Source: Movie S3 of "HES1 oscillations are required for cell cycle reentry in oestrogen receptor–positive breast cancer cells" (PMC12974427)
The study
The authors treat cultured MCF-7 human breast cancer cells with palbociclib, a CDK4/6 inhibitor, as a simple model of tumour cell dormancy, then withdraw the drug and follow single cells by confocal live imaging. They ask how the level of HES1, a transcriptional repressor in the Notch pathway, changes over time and how this relates to the cell cycle.

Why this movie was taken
It is the drug-withdrawal condition; separate movies show vehicle-treated and continuously palbociclib-treated cells. Cells spent 3 days in palbociclib and were then put into growth medium without it. Yellow is mVenus fused to endogenous HES1 (CRISPR knock-in); it also serves as the nuclear marker, and spreads into the cytoplasm when the nuclear envelope breaks down in mitosis. One field, one channel. The printed clock (h:min:s) runs from 6:00 to about 78:20, about 20 min per frame; its zero is not stated. The caption gives 96 h of imaging, longer than this file. Grid lines are 50 units apart, probably µm.

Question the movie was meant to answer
After the drug is removed, do the cells divide, and if so when, and how similar is the timing between cells?

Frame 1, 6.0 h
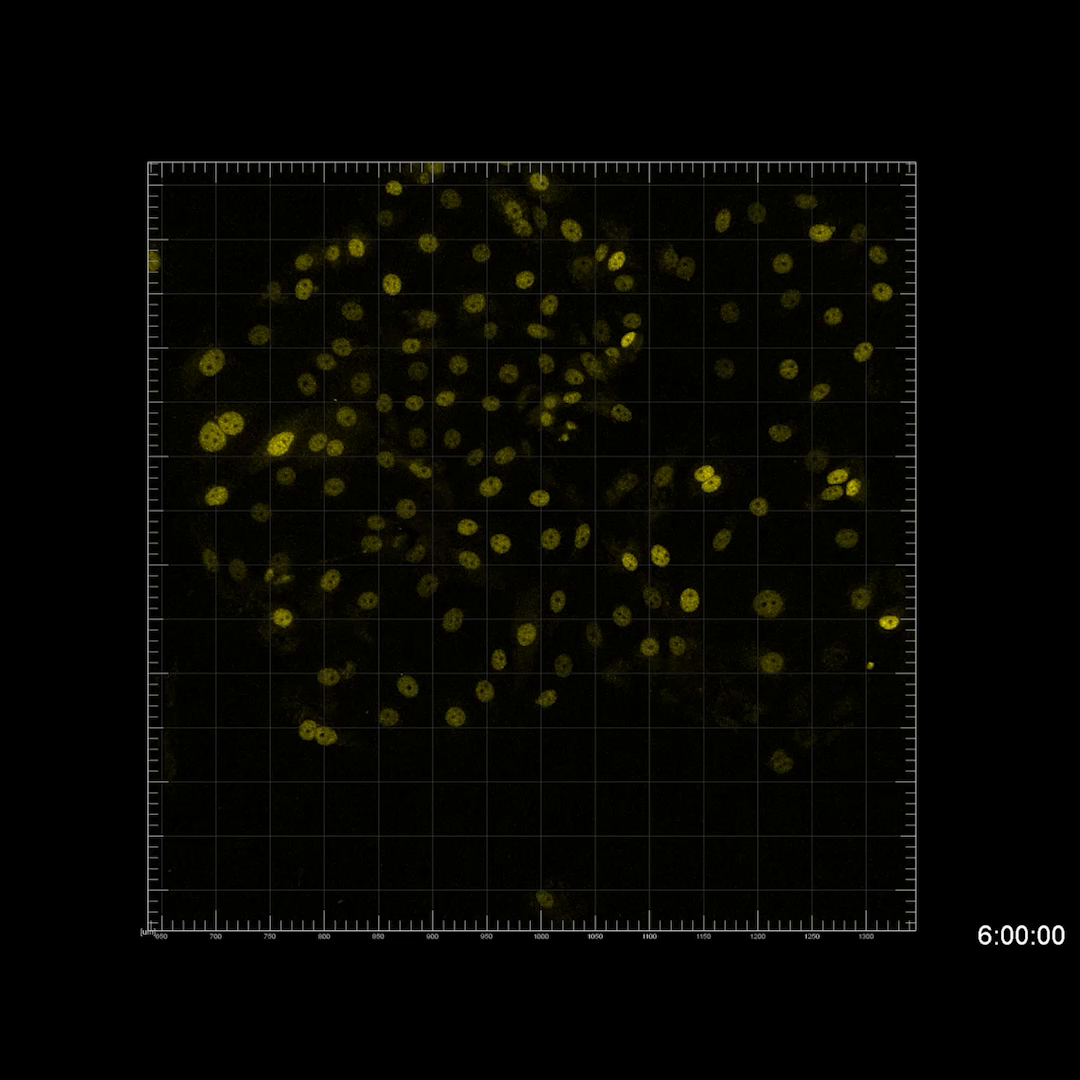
These are MCF-7 cells, oestrogen receptor-positive breast cancer cells growing as an epithelial island, each reporting its own HES1 protein through mVenus fused to the endogenous gene. HES1 is a short-lived repressor that also silences its own promoter, so its level can rise and fall over time; in other work it represses CDK inhibitors such as p21, which ties it to the cell cycle. Palbociclib blocks CDK4/6, keeping Rb active and E2F genes off, so cells stop in G1. With the drug gone, CDK4/6 should phosphorylate Rb again, and cells must still pass through S phase and G2 before dividing. The movie tests whether and when they do, and how closely together.

At this moment the population looks like interphase cells, consistent with G1 arrest, though HES1 alone cannot tell G1 from G2. HES1 fills smooth, intact nuclei and is excluded from dark spots that are probably nucleoli, and I see no clear cell with the diffuse signal expected in mitosis. HES1 level differs severalfold between neighbours, so a shared arrest has not given a shared HES1 level. A few nuclei are unusually large, perhaps polyploid or overgrown during arrest, and small bright fragments in the crowded centre are probably dying cells.

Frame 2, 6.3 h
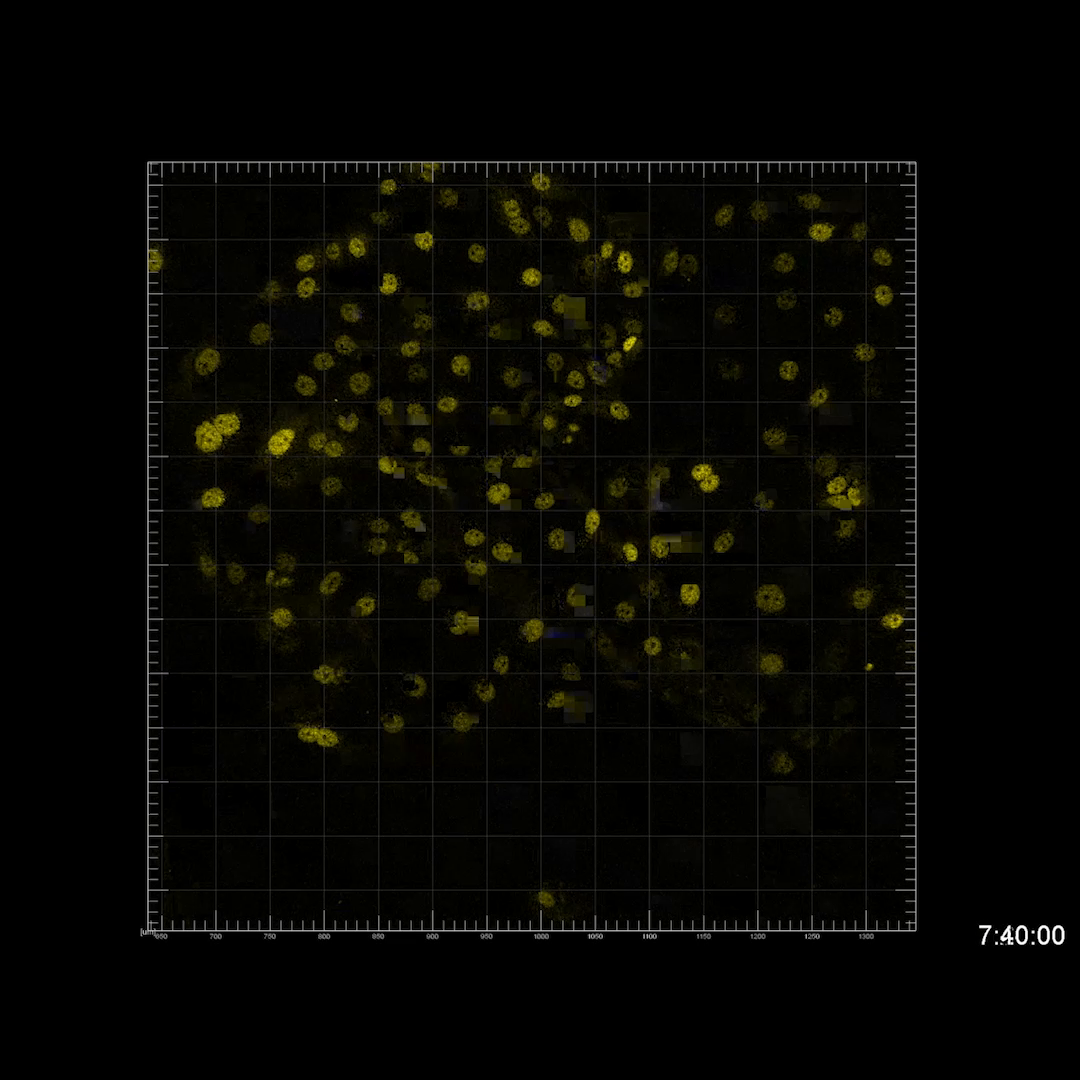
No division is visible yet by the printed 7:40, and the population still looks like interphase cells. Nuclei remain compact and HES1-filled, and I see no convincing mitotic spread of HES1 or new daughter pair. Any CDK4/6 reactivation would be invisible here: after a G1 arrest, cells must still inactivate Rb, copy their DNA and pass G2, which probably takes many more hours.

HES1 levels largely keep their ranking. The large pair at the island's edge and the brightest small nucleus near the crowded centre still stand out. HES1 has a half-life of tens of minutes in other cell types, so if turnover is similar here, the bright cells must be continuously replacing it. In other work on MCF-7, HES1 fluctuates over roughly a day, so 100 minutes would cover little of a cycle. Nuclei mostly shift by a few µm, consistent with slow crawling within the island. Cut-off nuclear edges and patchy brightness are video-decoding errors, so I would not read small HES1 changes here.

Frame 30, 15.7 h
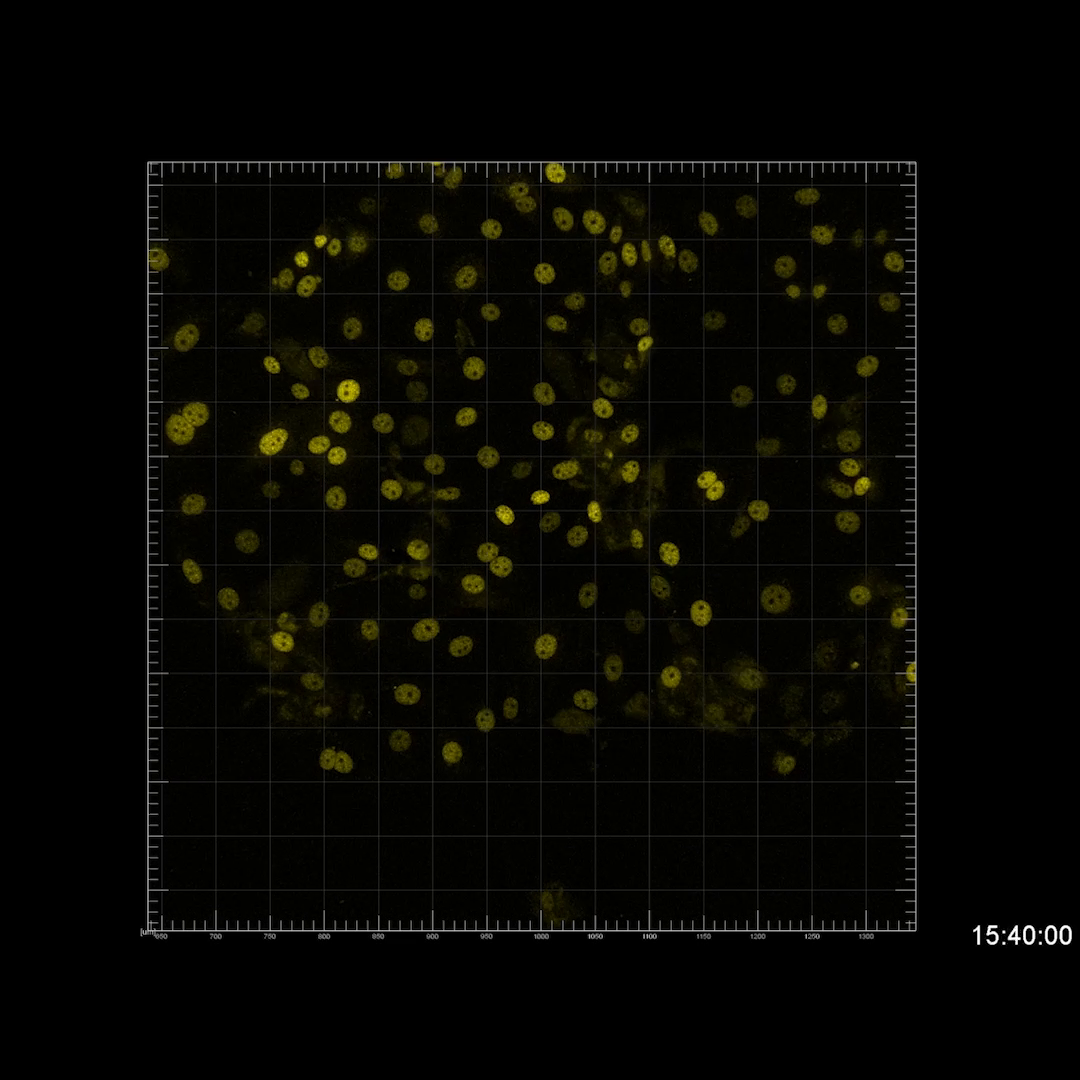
The first cells have resumed the cycle and are dividing, so the arrest is reversible. In the left-central island, one cell's HES1 spreads through its cytoplasm at 8:40, as expected once the nuclear envelope breaks down; it separates into two bodies at 9:20 and has two small nuclei by 9:40. A larger neighbour spreads its HES1 by 12:20 and leaves two small nuclei by 13:20, which then move apart. A third cell in the island is diffuse from 13:20 and splits at about 14:20, and a fourth, at the upper edge, is diffuse at 14:00 and has daughters by 15:00. The pace is therefore rising, from one division before 12:00 to several after.

Most cells remain in interphase and could be in late G1, S or G2. The daughters look bright, perhaps because HES1 is re-imported into smaller nuclei rather than newly made. Another cell's HES1 rises clearly between about 9:20 and 12:40 without division, so HES1 also changes within interphase. The persistent wispy patches are probably debris or overlying cells, so I don't count them as mitoses.

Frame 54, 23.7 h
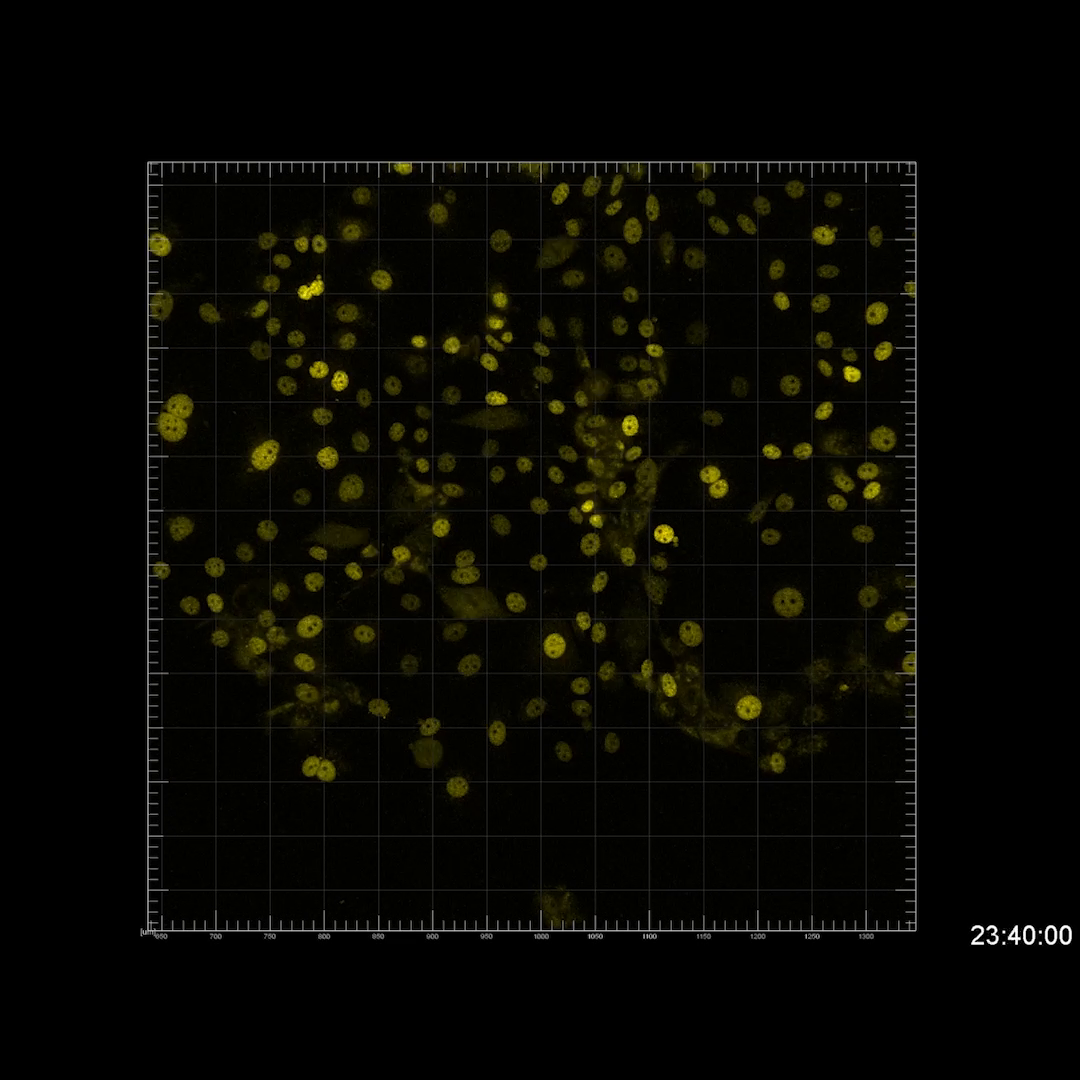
Release from arrest has become a wave of divisions, loosely synchronised rather than simultaneous. Between 17:00 and 18:20 many cells spread HES1 through their cytoplasm, and by 19:40 the central island holds many more, smaller nuclei; nuclei in the field rise from about 150 at 15:00 to about 210 at 24:00. At least four diffuse cells remain at 23:40, so divisions span some 15 h since 8:40. A shared G1 block probably aligned the cells, while differences in how fast each inactivates Rb and crosses S phase and G2 spread them out.

Some divisions are abnormal. In the central island two touching nuclei break down together at 17:00 inside one large round body, probably a binucleate cell, and by 18:20 three nuclei re-form: one apart, and two unequal ones that stay touching. Right of the crowded centre, another division leaves unequal daughters, the larger with small HES1-positive fragments that look like micronuclei. In other cells, division after prolonged CDK4/6 inhibition can missegregate chromosomes because DNA replication was faulty (PMC8922273), though extra centrosomes could also explain a three-way split.

Not every cell joins in: the large pair at the island's edge, the big bright nucleus beside it and a large pale nucleus in the sparser region stay undivided.

Two adjacent small nuclei, perhaps sisters, brighten together by 21:00 and dim by 23:40, suggesting a brief HES1 pulse after division.

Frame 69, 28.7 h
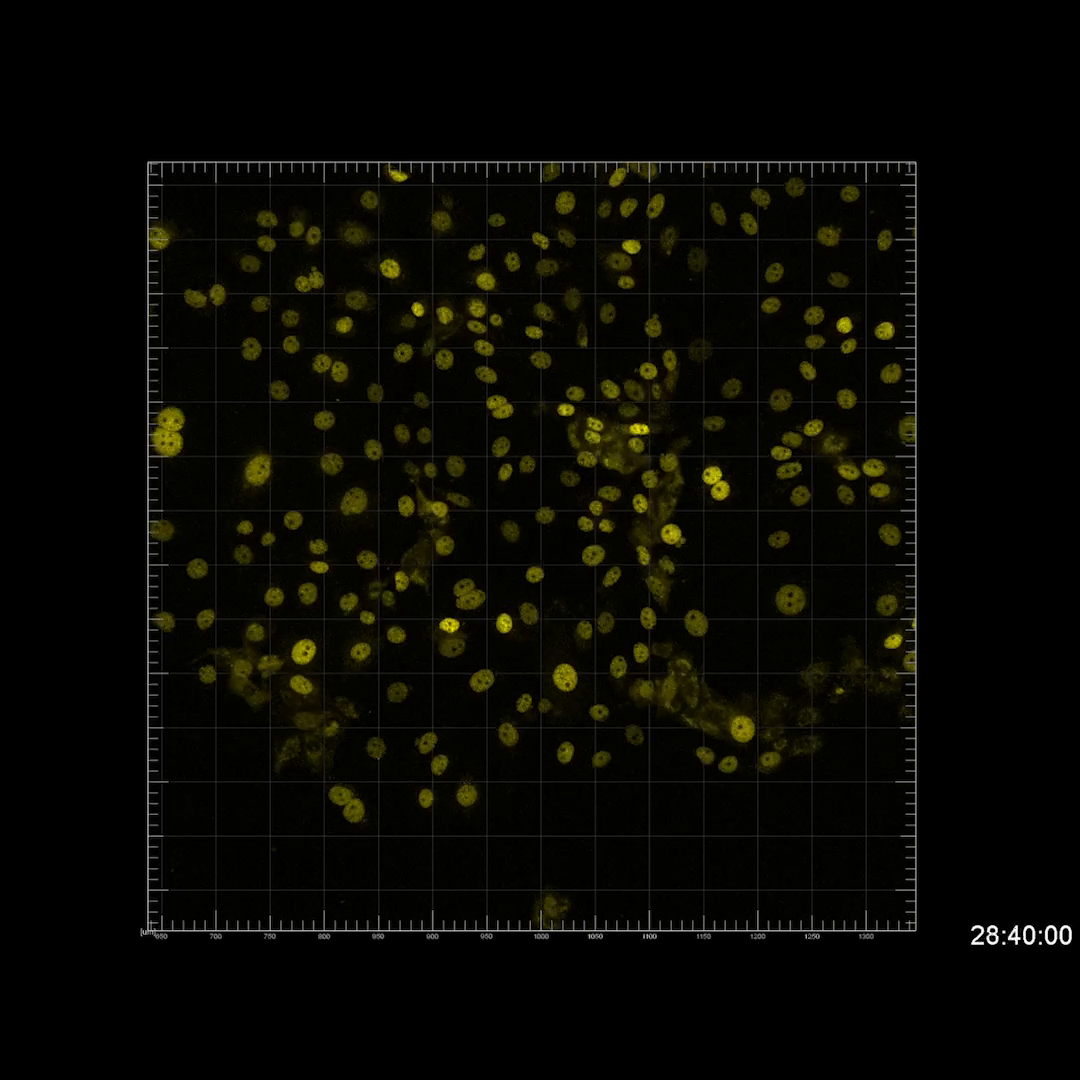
The division wave is tapering, and its late divisions show that HES1 can pulse in both daughters after mitosis. One cell in the central island, its HES1 still spread through the cytoplasm at 24:40, has given two small nuclei by 25:20. Both brighten together to a peak around 27:00-28:00 and are falling by 28:40. A second mitotic cell above it shows a close pair by 24:40, which is dim at 25:20-26:00, bright at 27:00 and fading by the end.

Because the rise comes an hour or more after nuclei re-form, re-import alone, which I suggested earlier, is unlikely to explain it. New synthesis or slower degradation probably adds HES1, and autorepression with rapid turnover could end the pulse. Sister synchrony suggests inherited regulatory state. Other daughters stay modest, so pulse size varies.

A few cells still enter mitosis near 26:00-27:00, but few look diffuse at 28:40. The large pair at the island's edge and the large pale nucleus remain undivided.

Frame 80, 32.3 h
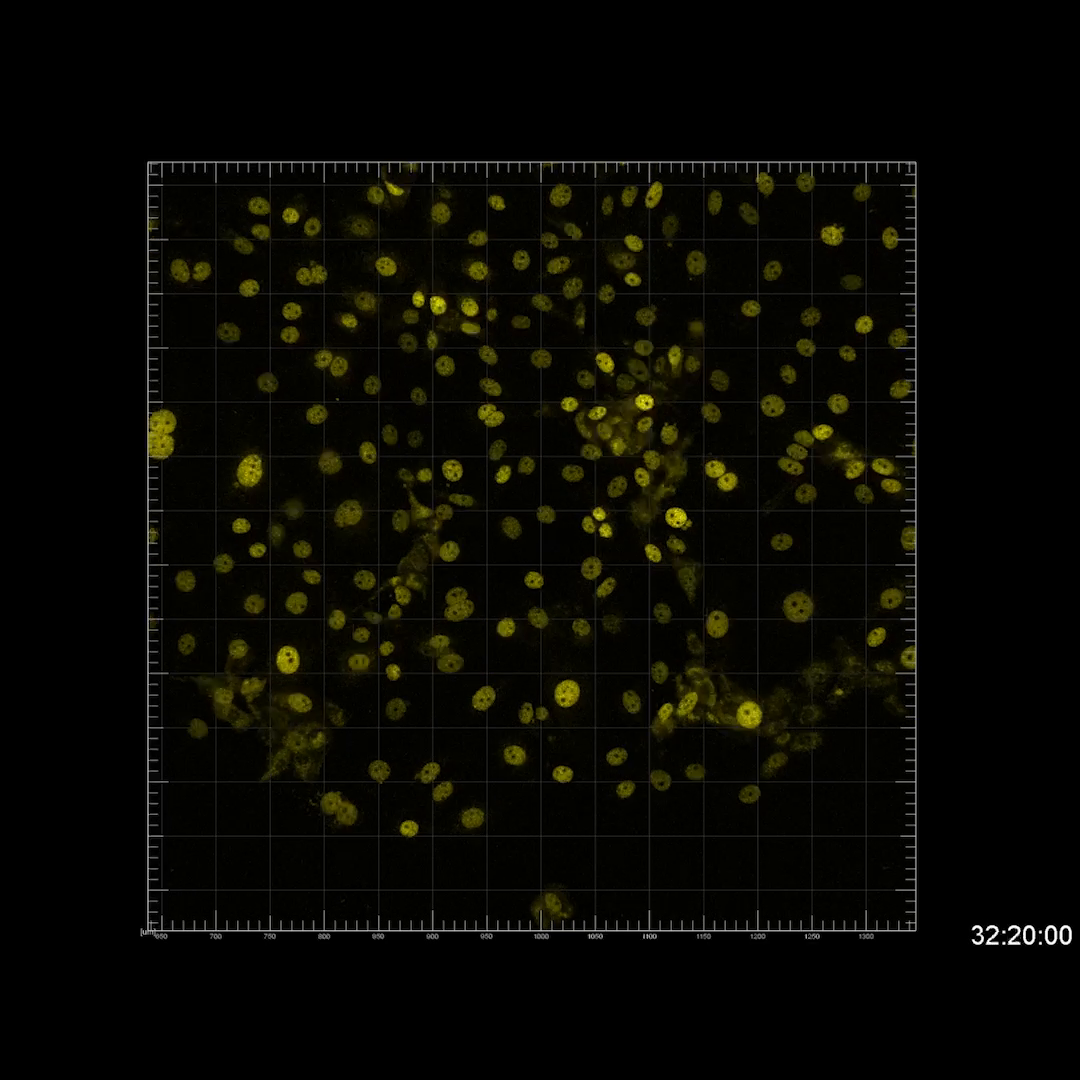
The main wave of divisions is largely over, though a few late cells are still dividing. Left of centre, one cell spreads its HES1 through the cytoplasm at 29:20, and small neighbouring nuclei, probably its daughters, lie there by 30:40. Further left, another is diffuse from 31:20 and has separated into two dim bodies at 32:20, and a third, above the crowded centre, is diffuse at 31:20-32:00. Divisions therefore span over 23 h.

HES1 pulses after division end quickly. The two bright small nuclei in the lower central island fall together to near their neighbours' level by about 30:00, so synthesis has probably dropped while rapid degradation clears the protein, as autorepression predicts. A bright small nucleus near the opposite edge also peaks around 30:00 and then fades. Other nuclei rise later, including a small group in the upper island by 31:40, so pulses are staggered across the population.

The large pair at the island's edge and the oversized pale nucleus still have not divided. The larger bright nuclei also keep high HES1 throughout, unlike the pulsing daughters, so loss of HES1 is not a general dimming.

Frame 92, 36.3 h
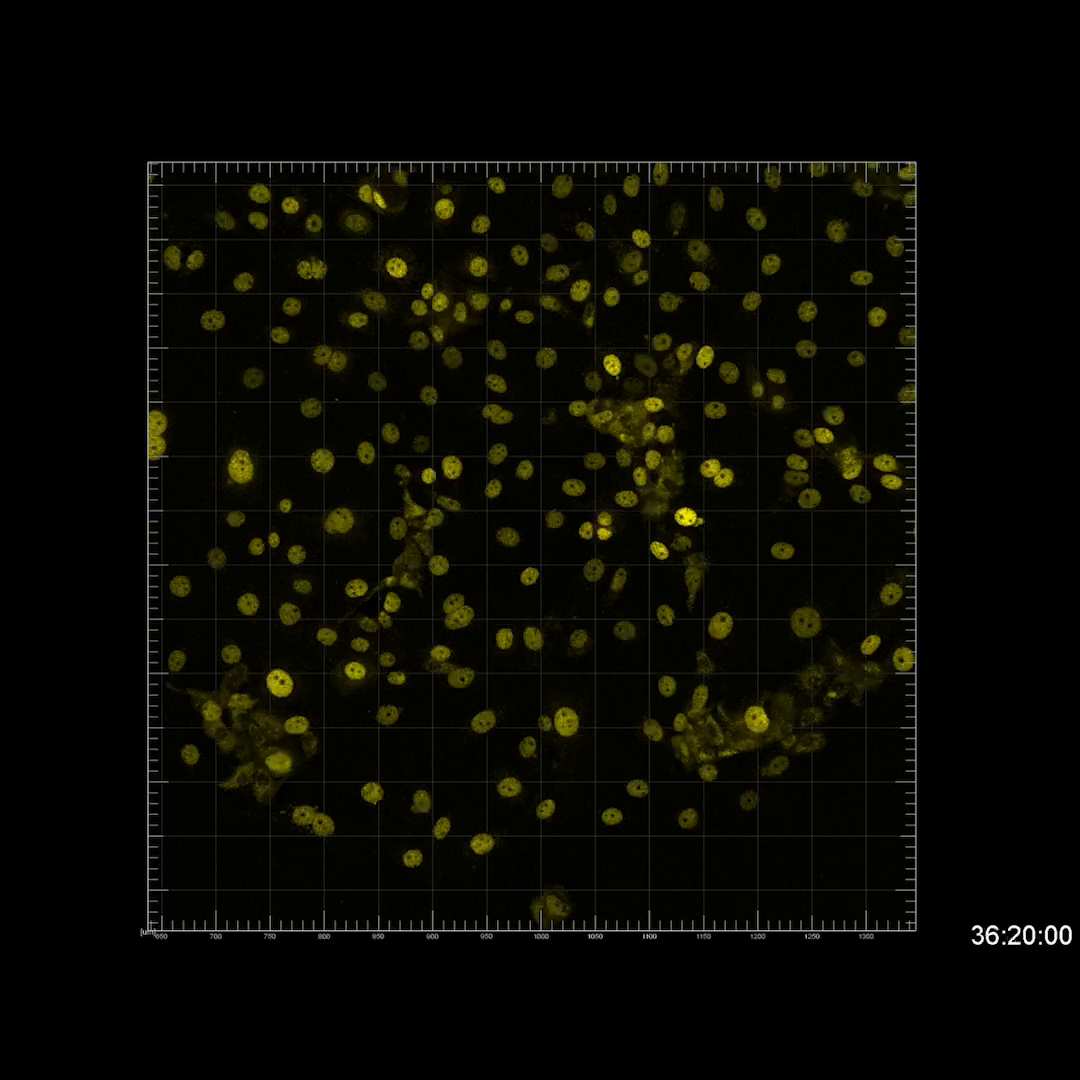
Only occasional stragglers are now dividing, so the tail of the release wave extends to about 36 h, some 27 h after the first mitosis. The cell left of centre that was separating at 32:20 completes division, with two small, well-filled nuclei from 32:40. Right of the crowded centre, one cell spreads its HES1 into a faint cloud at 35:00-35:40, and two small bright nuclei, its daughters, lie there by 36:20. These late cells probably left G1 or crossed S phase slowly.

Staggered HES1 pulses continue in interphase. The upper-island group fades by about 34:20, whereas two nuclei above the crowded centre peak around 34:20-35:00. Another nucleus, in the lower left, brightens between 32:20 and 33:40, then partly dims without dividing. Pulsing therefore does not require an immediate mitosis, though it could still follow the timing of each cell's earlier division.

The large edge pair and oversized pale nucleus remain undivided.

